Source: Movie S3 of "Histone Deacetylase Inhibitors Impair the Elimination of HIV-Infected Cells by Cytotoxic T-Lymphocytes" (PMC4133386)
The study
The authors test how histone deacetylase inhibitors, drugs considered for waking latent HIV, affect the viability and functions of human T cells, including cytotoxic T lymphocytes (CTL).

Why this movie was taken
It is the romidepsin condition of a set that also has untreated and SAHA-treated CTL. A human CTL clone specific for the HIV-Gag peptide SLYNTVATL was cultured with 25 nM romidepsin (for 20 or 24 h; the paper gives both), then mixed in a 3D collagen matrix with HLA-matched human B lymphoblastoid cells (BLCL) pulsed with that peptide as targets. Single panel, brightfield plus fluorescence. Red: Alexa Fluor 555 cholera toxin B, labelling CTL membranes. Green: Sytox green in the medium, which enters cells with disrupted membranes and binds DNA, marking dead cells. BLCL carry no label of their own. The printed clock is hh:mm, 00:00 to 05:34, 327 frames, so about 1 min per frame. Scale bar 10 µm.

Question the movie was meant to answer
How do romidepsin-treated CTL behave in the matrix and towards target cells, and what becomes of both cell types?

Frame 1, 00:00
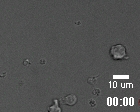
A cytotoxic T cell normally crawls through collagen by amoeboid shape change, scanning the surfaces it meets. When its receptor recognises SLYNTVATL on a matching HLA molecule, it stops, forms a synapse and releases perforin and granzymes, and the target dies. Here the B lymphoblastoid cells carry that peptide, so recognition should be possible. What is in doubt is whether CTL that have spent about a day in romidepsin can still migrate, engage and kill, or even survive. Histone deacetylase inhibition broadly alters gene expression and can trigger apoptosis in lymphocytes.

At time zero, the potential targets appear intact. The large, rounded, unlabelled cell, about 10 µm across with a small protrusion, is probably a BLCL, as are the rounded cell and its neighbour with a stubby projection at the lower edge. None takes up Sytox, so no cell in view has a detectably breached membrane. Cholera toxin B marks only a sliver of membrane at the right margin, probably the edge of a CTL mostly outside the field, and it touches none of these cells. The scattered bodies of about 3 to 6 µm are probably cell fragments or debris; without Sytox signal, they show no accessible DNA. No CTL–target contact is visible yet, so this is the baseline before any encounter.

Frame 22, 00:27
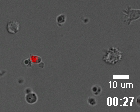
The romidepsin-treated CTL can still crawl. One cholera toxin B-labelled cell enters, covers about 12 µm in roughly 4 min, then slows and stays among the small, probably debris-like bodies from about 00:16. Its label sits at the rear while it travels, as expected if the GM1-rich membrane bound by cholera toxin B gathers in the uropod of a polarised T cell. It displaces one of the bodies, so it is probably probing or adhering to them, but it has not touched the nearby unlabelled rounded cell, a likely BLCL.

The likely BLCL on the opposite side ruffles vigorously. A slender unlabelled cell joins it between 00:09 and 00:13, rounds up against it and stays attached until about 00:23; by 00:24 it can no longer be distinguished, and it is not seen leaving, so it may still lie against or over its partner. This could be a poorly labelled CTL or another BLCL, so it is not clear evidence of target recognition. The surface turns knobby while the two are joined, and the spikes at 00:27 could reflect active ruffling or early injury, but no cell takes up Sytox, so no lytic kill is detectable yet.

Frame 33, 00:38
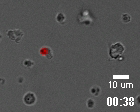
The romidepsin-treated CTL remains motile and polarised. After lingering until about 00:31, it extends an unlabelled, ruffling front, pulls away from the dark body behind it by 00:36 and ends about 8 µm away at 00:38. Cholera toxin B stays over its rear, as expected for actin-driven protrusion in front of a uropod. The small body earlier noted on its front side now looks more like part of its own pseudopod.

Unlabelled cells, probably BLCL, are active too. One spread cell crawls in, sheds a small trailing body by 00:31 and covers roughly 30 µm, passing the ruffling cell without stopping; its blurred, bright outline at 00:38 suggests movement out of the focal plane. Another alternately rounds and ruffles. The spiky cell becomes more compact with broader folds, weakening the case for injury, though its small bright bulge remains ambiguous.

The labelled CTL touches none of these larger cells and no Sytox enters, so its killing capacity remains untested.

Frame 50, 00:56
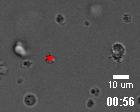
The romidepsin-treated CTL keeps remodelling its shape but makes little progress, because it does not hold one direction. It protrudes away from its cholera toxin B-rich side until about 00:46, points the opposite way by 00:49, and at 00:52 has extensions at both ends with the label between them. It then draws in to a compact body by 00:56, only about 5 µm from its 00:38 position. Front and rear are probably competing for actomyosin activity; the central label also suggests that some toxin may be internalised, rather than marking only a uropod. Rounding could be a pause or early injury.

Two unlabelled cells, probably BLCL, adhere by 00:49 and ruffle together at 00:52, close to the CTL's narrow tip. By 00:56 they appear to have separated, one apparently leaving the focal plane, with no CTL contact visible.

The spiky cell extends and retracts a slender process, again favouring active ruffling. Sytox remains excluded, though it would miss early apoptosis.

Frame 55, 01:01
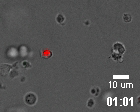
The romidepsin-treated CTL is still alive enough to reshape and move, but it does not sustain a crawl. It stretches briefly at 00:58, then rounds up by 01:00, about 4 µm from its 00:56 position, with cholera toxin B spread over most of the body. Loss of a distinct front and uropod suggests weakened polarity, either a pause or early injury.

The unlabelled cells, probably BLCL, move more vigorously. One enters from the side margin, narrows to a neck behind a ruffling lobe at 00:59, then flattens and branches that front by 01:01, probably through actin-driven protrusion around or between collagen fibres. Out of focus, a single bright body becomes two of similar size. Two overlapping cells moving apart would explain this, so the pair from 00:52 may not have separated by 00:56; division or a constricted single cell cannot be excluded.

The CTL has no clear contact with any of them, and no intact cell shows obvious Sytox entry, so killing is still untested.

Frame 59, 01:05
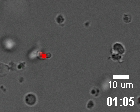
The romidepsin-treated CTL may now be making its first contact with a potential target, mainly because the other cell comes to it. One unlabelled cell, probably a BLCL, extends toward the CTL at 01:02, reaches its side by 01:03, then draws up its rear and remains against it through 01:05. The CTL responds or happens to repolarise: it lengthens toward that cell and shifts about 2 µm, leaving a small rounded knob at its opposite end, probably a trailing part or bleb. This argues that its earlier rounding was a pause rather than terminal injury. The neighbour is out of focus, so it could be passing above or below, and two minutes of apposition does not establish a synapse.

The second out-of-focus cell ruffles, then rounds and moves away, so the pair are independent cells rather than one constricted cell. The spread cell at the margin withdraws its flattened front. Neither contacting cell shows Sytox entry; only faint signal marks a small debris-like body nearby.

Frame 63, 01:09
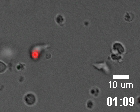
The romidepsin-treated CTL's contact with its neighbour now looks real, since the two move as a unit. The cholera toxin B-labelled membrane overlaps the unlabelled cell by 01:07 and shifts about 5 µm by 01:09, while a slender unlabelled process lengthens on the opposite side. The CTL is probably adhering to a moving BLCL, or being dragged by it. However, the outline now resembles a single polarised cell with a labelled rounded end, so label transfer, uptake of a CTL fragment or simple overlap remain possible. Coupled movement alone does not show a stable killing synapse.

The small knob stays behind as the label moves off, so it was either shed by the CTL or a separate body, not a still-attached bleb.

Another unlabelled cell, probably a BLCL, crawls about 11 µm, then spreads two pointed protrusions. The marginal cell has rounded up and tapers toward nearby debris, perhaps tethered there. No intact cell admits Sytox, so no lytic kill is detectable.

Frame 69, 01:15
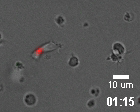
The romidepsin-treated CTL now most likely holds an unlabelled partner, probably a BLCL, and the two move as a joined pair. Labelled and unlabelled parts share a continuous outline that could pass for one polarised cell, but together they cover roughly 140 µm², against 40–65 µm² for the CTL alone before contact, and the cell that came alongside at 01:03 has not been seen to leave. The unlabelled part does the moving: it stretches the pair to about 20 µm, fans out by 01:14 and narrows to a spiky tip by 01:15, while the CTL's far end stays nearly fixed. In other HIV-specific CTL in collagen, a CTL that engages a target arrests while the target may crawl on, tethered to it (PMC3923750). From about 01:12 the cholera toxin B signal moves off the CTL's rounded end toward the junction, perhaps GM1-rich membrane gathering at the contact. A single stretched CTL, or label passed to the neighbour, is less likely but not excluded.

A second unlabelled cell, probably a BLCL, ruffles about 17 µm toward the pair, then rounds up by 01:15, roughly 9 µm short of the leading tip. The marginal cell stretches toward the debris at 01:10, then withdraws. An out-of-focus cell crosses the faintly Sytox-positive debris, but the signal stays with the debris, so no new death is detectable.

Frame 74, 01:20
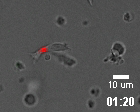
The romidepsin-treated CTL stays put with its unlabelled partner attached, while a second likely BLCL brushes past the pair. That newcomer extends to the partner's tip at 01:16, draws up beside it at 01:17, then is separated by a few micrometres at 01:18. It sends out a new lobe and by 01:20 stretches a tapering process to the pair's flank, near the cholera toxin B signal. The CTL makes no turn toward it, so this looks like passing contact made by the newcomer rather than a second engagement.

The pair lengthens to about 25 µm. The partner's front keeps ruffling while the CTL's far end splits into thin points from 01:17, probably retraction fibres on still-adherent membrane as the partner pulls. The label advances only about 3 µm, so the CTL yields little. Arrest with a sustained hold fits target recognition, though signalling is not visible.

Sytox remains confined to debris. The partner has been held for about 17 min and still ruffles; in other HIV-specific CTL, lethal hits led to blebbing in about 15 min on average (PMC3923750), so no prompt kill has occurred.

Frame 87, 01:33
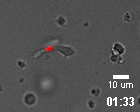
The romidepsin-treated CTL stays nearly arrested, tethered to a partner that cannot pull it far. The pair holds at about 25 µm. The partner's unlabelled front reshapes continually, forking at 01:24, tapering at 01:31 and broadening by 01:33, and a pale gap or constriction now separates its body from the cholera toxin B signal, as expected where two cells meet. The CTL's splayed far end gathers into a single tail by 01:27, yet the label advances only about 4 µm in 13 min. The partner protrudes well, so adhesion of the CTL to collagen, or its grip on the partner, is probably what limits travel.

The second cell's contact breaks by 01:22. It crawls more than 20 µm away and leaves the focal plane, so the CTL formed no lasting synapse with it. Another unlabelled cell enters, squeezes toward the partner's front by 01:29 and slides back alongside the pair, overlapping near the label at 01:33. It blurs and brightens, so it may be passing above or below. All of these are probably BLCL, though unlabelled CTL are possible.

The stationary rounded cell's beaded attachments become rounder, perhaps blebs. After half an hour of tethering, Sytox still marks only debris, so no lytic kill is detectable.

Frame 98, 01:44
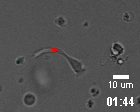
The romidepsin-treated CTL is still anchored while its unlabelled partner crawls away from it, stretching the pair from about 25 to 35 µm or more. The partner's wide body, which probably holds its nucleus, moves about 10 µm and turns away from its original axis, and its ruffling tip branches around 01:40. The CTL's tail barely moves, the cholera toxin B signal advances only about 3 µm, and the neck ahead of the label thins by 01:44. A target pulling a long strand of its own cytoplasm away from an arrested CTL is a known form of tether, described for untreated HIV-specific CTL (PMC3923750), so this needs no drug effect to explain it. T cells with Rho kinase inhibited also grow long adherent tails (PMC2808253), so one overstretched CTL remains a weaker alternative.

The overlapping unlabelled neighbour blurs by 01:35 and is gone by 01:37, so that contact was transient or a passage at another depth, not a lasting synapse.

The stationary rounded cell's largest attached body shrinks into irregular remnants beside a bright bead, which could be bleb retraction or fragmentation. Neither this cell nor the tethered partner admits Sytox, so no lytic kill is detectable.

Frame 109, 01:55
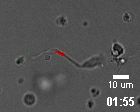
The romidepsin-treated CTL's tethered partner, rather than the CTL itself, now turns toward the stationary rounded cell. The partner's leading end briefly rounds at 01:46, then sends out two competing protrusions at 01:48. The one toward the rounded cell wins and becomes a ruffling front that forks again at 01:53. Its body follows by about 10 µm, but the CTL's far tail tip hardly moves, so the pair now spans roughly 45 µm. By 01:55 the CTL's tail has thinned from a ribbon to a thread and the cholera toxin B signal has edged about 4 µm forward. The partner's pull is probably drawing the CTL's cytoplasm and membrane out of its tail while the tip stays adherent, so the tether bears real tension.

The rounded cell's attached remnants now bear long, fine processes, perhaps retraction fibres or apoptotic extensions. The partner's front reaches the bead near them at 01:53 but stays a few micrometres from the cell body, so the turn could be chance steering. No new Sytox uptake appears in any of these cells.

Out of focus, one bright body elongates, then two are seen: overlapping cells separating, a new arrival or division.

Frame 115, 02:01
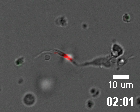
The romidepsin-treated CTL's partner reaches the stationary rounded cell at about 01:58 and stays against its lower edge and attached bodies through 02:01. The CTL itself is still some 20 µm behind, so this is probably contact between two unlabelled cells and not a second CTL–target encounter. The partner's front keeps ruffling and its body is drawn into a long taper, so it may be probing or simply wedged. The rounded cell still excludes Sytox.

The pair now spans nearly 50 µm. The CTL's tail tip creeps only about 2 µm, while the cholera toxin B signal slides roughly 5 µm forward. The bend ahead of the label stays put as the partner advances beyond it, so a collagen fibre probably pins or guides the tether there, adding to the resistance. After nearly an hour of tethering the partner still crawls and ruffles, so the CTL has not delivered an evident lethal hit.

One out-of-focus cell elongates, moves toward the CTL's tail and fades by 02:00, supporting two independent cells. The bright spot over the label at 02:01 is probably this cell crossing at another depth.

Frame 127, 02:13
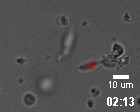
The romidepsin-treated CTL finally loses its hold on the matrix and is pulled after its partner. Its tail thread shortens by roughly 14 µm up to 02:11, while the cholera toxin B label gathers into a compact spot at the bend and waits there from 02:07. The rear then recoils about 15 µm by 02:13, its end drawn to the old bend, and the label jumps about 8 µm. Slow yielding followed by a snap suggests that tension in the tether, helped perhaps by the CTL's own contractility, overcame adhesion or snagging on collagen. The CTL ends as a short, thick spindle and the neck to its partner shortens, so the link between them held.

The partner's front has now stayed against the rounded cell and its attached bodies for about 15 min. Those bodies become more folded, and where the partner ends is unclear. This could be sustained adhesion or wedging; the rounded cell still excludes Sytox, so no lytic kill is detectable.

The bright spot over the label emerges as a separate, elongated cell, probably a BLCL, which moves clear by 02:13 without being dragged along, so it probably only crossed the tail.

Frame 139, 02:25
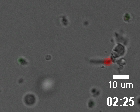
The romidepsin-treated CTL is drawn up to the rounded cell while its partner probably squeezes past that cell. The partner's body, which lay beneath the rounded cell at 02:13, slides out of sight against it by about 02:19. A new ruffled protrusion emerges on the far side from 02:21 and fans out about 8 µm by 02:25. Meanwhile the cholera toxin B label advances about 10 µm and reaches the rounded cell, while the CTL's tail end follows by about 6 µm, splaying into two points before narrowing to one. The matching times suggest that the partner, still tethered, tows the CTL as it goes. The fan could instead belong to the rounded cell, since the join is hidden.

This is the CTL's own first contact with the rounded cell, which still excludes Sytox. Its interior looks more even, perhaps because the partner overlaps it.

The unlabelled cell that crossed the tail, probably a BLCL, fans its front and crawls roughly 30 µm to leave the field by 02:23, well outpacing the CTL.

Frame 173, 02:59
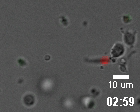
The romidepsin-treated CTL has probably lost its partner, which has squeezed past the rounded cell and left it behind. The fan beyond that cell thickens by 02:31 and becomes a distinct, compact cell about 8 µm across by 02:42. It then points down a tapered process at 02:53 and sends spiky protrusions the opposite way by 02:59. The labelled CTL stays on the near side: its cholera toxin B signal creeps forward until 02:42, then slips back about 3 µm, as expected if tension was lost when the tether stretched or broke. The far cell could also be a separate unlabelled cell, since the passage was hidden.

If it is the partner, it escaped alive and motile after about 100 min. In other HIV-specific CTL, targets held by a tether died after about 80 min on average, and those that escaped did so after only about 12 min (PMC3923750), so this was an unusually long hold without a kill.

The rounded cell looks darker and more compact, but still excludes Sytox, so no lysis is evident. Two other out-of-focus cells, possibly BLCL, have arrived near distant debris.

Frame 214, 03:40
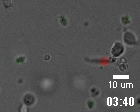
The romidepsin-treated CTL has stopped moving. Over 41 min its tail tip and cholera toxin B signal hold their places, with no sustained advance or retraction, although nothing visible is now pulling on it. It still covers at least as much area as the whole cell did while crawling before 01:00, so it is probably the complete CTL rather than a severed tail. Arrest while pressed against the rounded cell could be a hold on a second target, loss of actomyosin activity or injury. Sytox stays out, so its membrane has not detectably failed.

The far unlabelled cell rounds up, puts out short protrusions by 03:33 and tapers away by 03:40, yet stays beside the rounded cell. If it is the escaped partner, the long tether left its protrusive activity intact. A fine strand near the small bodies below swings and disappears among them, so it does not link the far cell to the CTL.

The rounded cell still excludes Sytox about 75 min after the CTL reached it. Other unlabelled cells, probably BLCL, keep crawling, and Sytox marks only debris.

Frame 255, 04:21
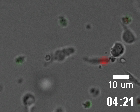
The romidepsin-treated CTL is still arrested. Its tail tip has held its place for over 80 min and its cholera toxin B signal has only slipped back about 2 µm, at about 03:58, away from the rounded cell. Unlabelled cells crawl freely through the same matrix, so the arrest is local to this cell, either a prolonged hold, lost contractility or injury, and not a general failure of migration in the gel.

An unlabelled cell, probably a BLCL, enters by 04:01, spreads a branched front, and comes within a few micrometres of the CTL by 04:14. What is probably the same cell lies farther off, elongated, at 04:21, so no lasting contact formed and the CTL did not turn toward it. Elsewhere another unlabelled cell touches and overlaps a second rounded cell between 04:08 and 04:21.

The far cell extends away from the debris at 04:01, rounds, then tapers toward it by 04:21. It stays active beside the rounded cell but never pulls on the CTL, which supports a broken tether.

The rounded cell excludes Sytox about 2 h after the CTL reached it; only debris stains, so no lytic kill is detectable.

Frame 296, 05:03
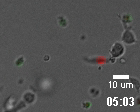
The romidepsin-treated CTL stays stranded. Its tail tip holds while the cholera toxin B signal slips back roughly 2 µm further, away from the rounded cell, mostly by 04:56. No protrusion or recoil accompanies the slip, so slow relaxation or redistribution of label is more likely than renewed crawling. If the label had gathered at a contact, its retreat could mean that the CTL's hold on the rounded cell is loosening, but the signal is too coarse to show this.

The far unlabelled cell, probably the former partner, remains beside the rounded cell but keeps remodelling: it rounds by 04:28, buds sideways at 04:36, and by 05:03 sends a branched process alongside the debris. Its cytoskeleton is active about 4 h after it first met the CTL, so no delayed death has followed.

Other unlabelled cells, probably BLCL, migrate briskly. One, probably a single cell, leads with finger-like protrusions toward the margin, turns back by 04:49, then travels roughly 25–30 µm in 7 min. An elongated cell, perhaps the same one, abuts another rounded cell at 05:03.

The original rounded cell still excludes Sytox more than 2.5 h after the CTL reached it, so no lytic kill is detectable.

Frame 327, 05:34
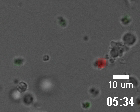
The rounded cell beside the romidepsin-treated CTL starts to break up. It is still largely smooth at 05:18, textured at 05:24, and by 05:29 a cluster of blebs and lobes that persists at 05:34. This fits apoptosis, in which actomyosin contraction drives blebbing while the plasma membrane still excludes Sytox. Vigorous ruffling is less likely but possible.

The CTL rounds up in the same few minutes: its tail tip pulls in about 7 µm, mostly between 05:24 and 05:29, leaving a compact body about 8–10 µm across, the size of the whole CTL while it crawled, with cholera toxin B over most of it. Regained contractility, lost adhesion or early injury could each do this. The timing suggests a link: a delayed hit by the CTL, whose cytotoxic contacts often end in blebbing without membrane rupture in other work (PMC3923750), or toxicity shared by both cells. Coincidence is possible too, because the rounded cell has not crawled since about 00:30 and had shed or bound small bodies before the CTL arrived. About 3 h after the CTL reached it, delayed killing cannot be excluded or proved.

The far cell withdraws its process and rounds, without blebbing. Other unlabelled cells, probably BLCL, repeatedly touch or overlap the other rounded cell. Sytox still marks only debris, so no membrane rupture is recorded before the movie ends.

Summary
A CTL crawls by pushing out an actin-rich front and pulling in its rear; on recognising peptide–HLA, it normally stops, forms a synapse and kills with perforin and granzymes. Here the one clearly labelled romidepsin-treated CTL enters by 00:27 and reshapes repeatedly. At 01:03 an unlabelled cell, probably a BLCL, comes alongside and apparently never leaves: from 01:09 label and unlabelled body move as one outline, two to three times the CTL's own area. The CTL then stays almost arrested while its partner crawls on, stretching the pair to about 35 µm at 01:44 and nearly 50 µm by 02:01, until the CTL's tail snaps free by 02:13. The partner seems to squeeze past a stationary rounded cell (02:19–02:42) and emerge alive, leaving the CTL beside that cell, almost still from about 02:59 to 05:18. Between 05:24 and 05:34 the CTL rounds up as the rounded cell blebs. Sytox enters only small debris-like bodies, so none of these cells shows membrane rupture.

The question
The movie answers partly. This CTL can still crawl, polarise and hold a cell, probably a target, for about 100 min, but no kill follows: the partner keeps ruffling and remains active to 05:34. Other contacts are passing. The rounded cell's late blebbing (05:29–05:34) suggests apoptosis about 3 h after the CTL reached it, but delayed killing, drug carry-over and spontaneous death remain possible. The CTL ends arrested and rounded, perhaps injured, yet Sytox-negative, so its death is unproven. In the companion untreated movie a CTL clamps a rounded cell within about half an hour and a body beside the pair turns Sytox-positive; the SAHA movie shows a long tether much like this one. One CTL per movie and unlabelled targets prevent attributing the failure to romidepsin.

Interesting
1. The CTL holds a moving cell that stretches away and apparently escapes. Such failed tethers occur with untreated HIV-specific CTL, with weak or absent calcium signals (PMC3923750), but lasted only about 12 min there. Romidepsin could weaken signalling or granule release while sparing adhesion. I am fairly confident of the two-cell reading; a single overstretched CTL with a failing rear is the alternative. Dyed targets and calcium imaging in many treated and untreated CTL would test this.

2. The CTL rounds up just as its neighbour blebs, after hours of near-stillness. A late lytic hit or shared toxicity could link them. Confidence in the timing is good, in a link low. Whole-cell CTL and target dyes, a caspase-3 reporter and peptide-free targets would separate these.

3. More debris-like bodies admit Sytox over time: none at 00:00, one from about 01:05 and four by about 04:00. They may be apoptotic bodies or shrunken cells that become leaky, meaning Sytox lags death. I am moderately confident; focus drift could contribute. Annexin V with a nuclear dye, imaged in z-stacks, would test it.

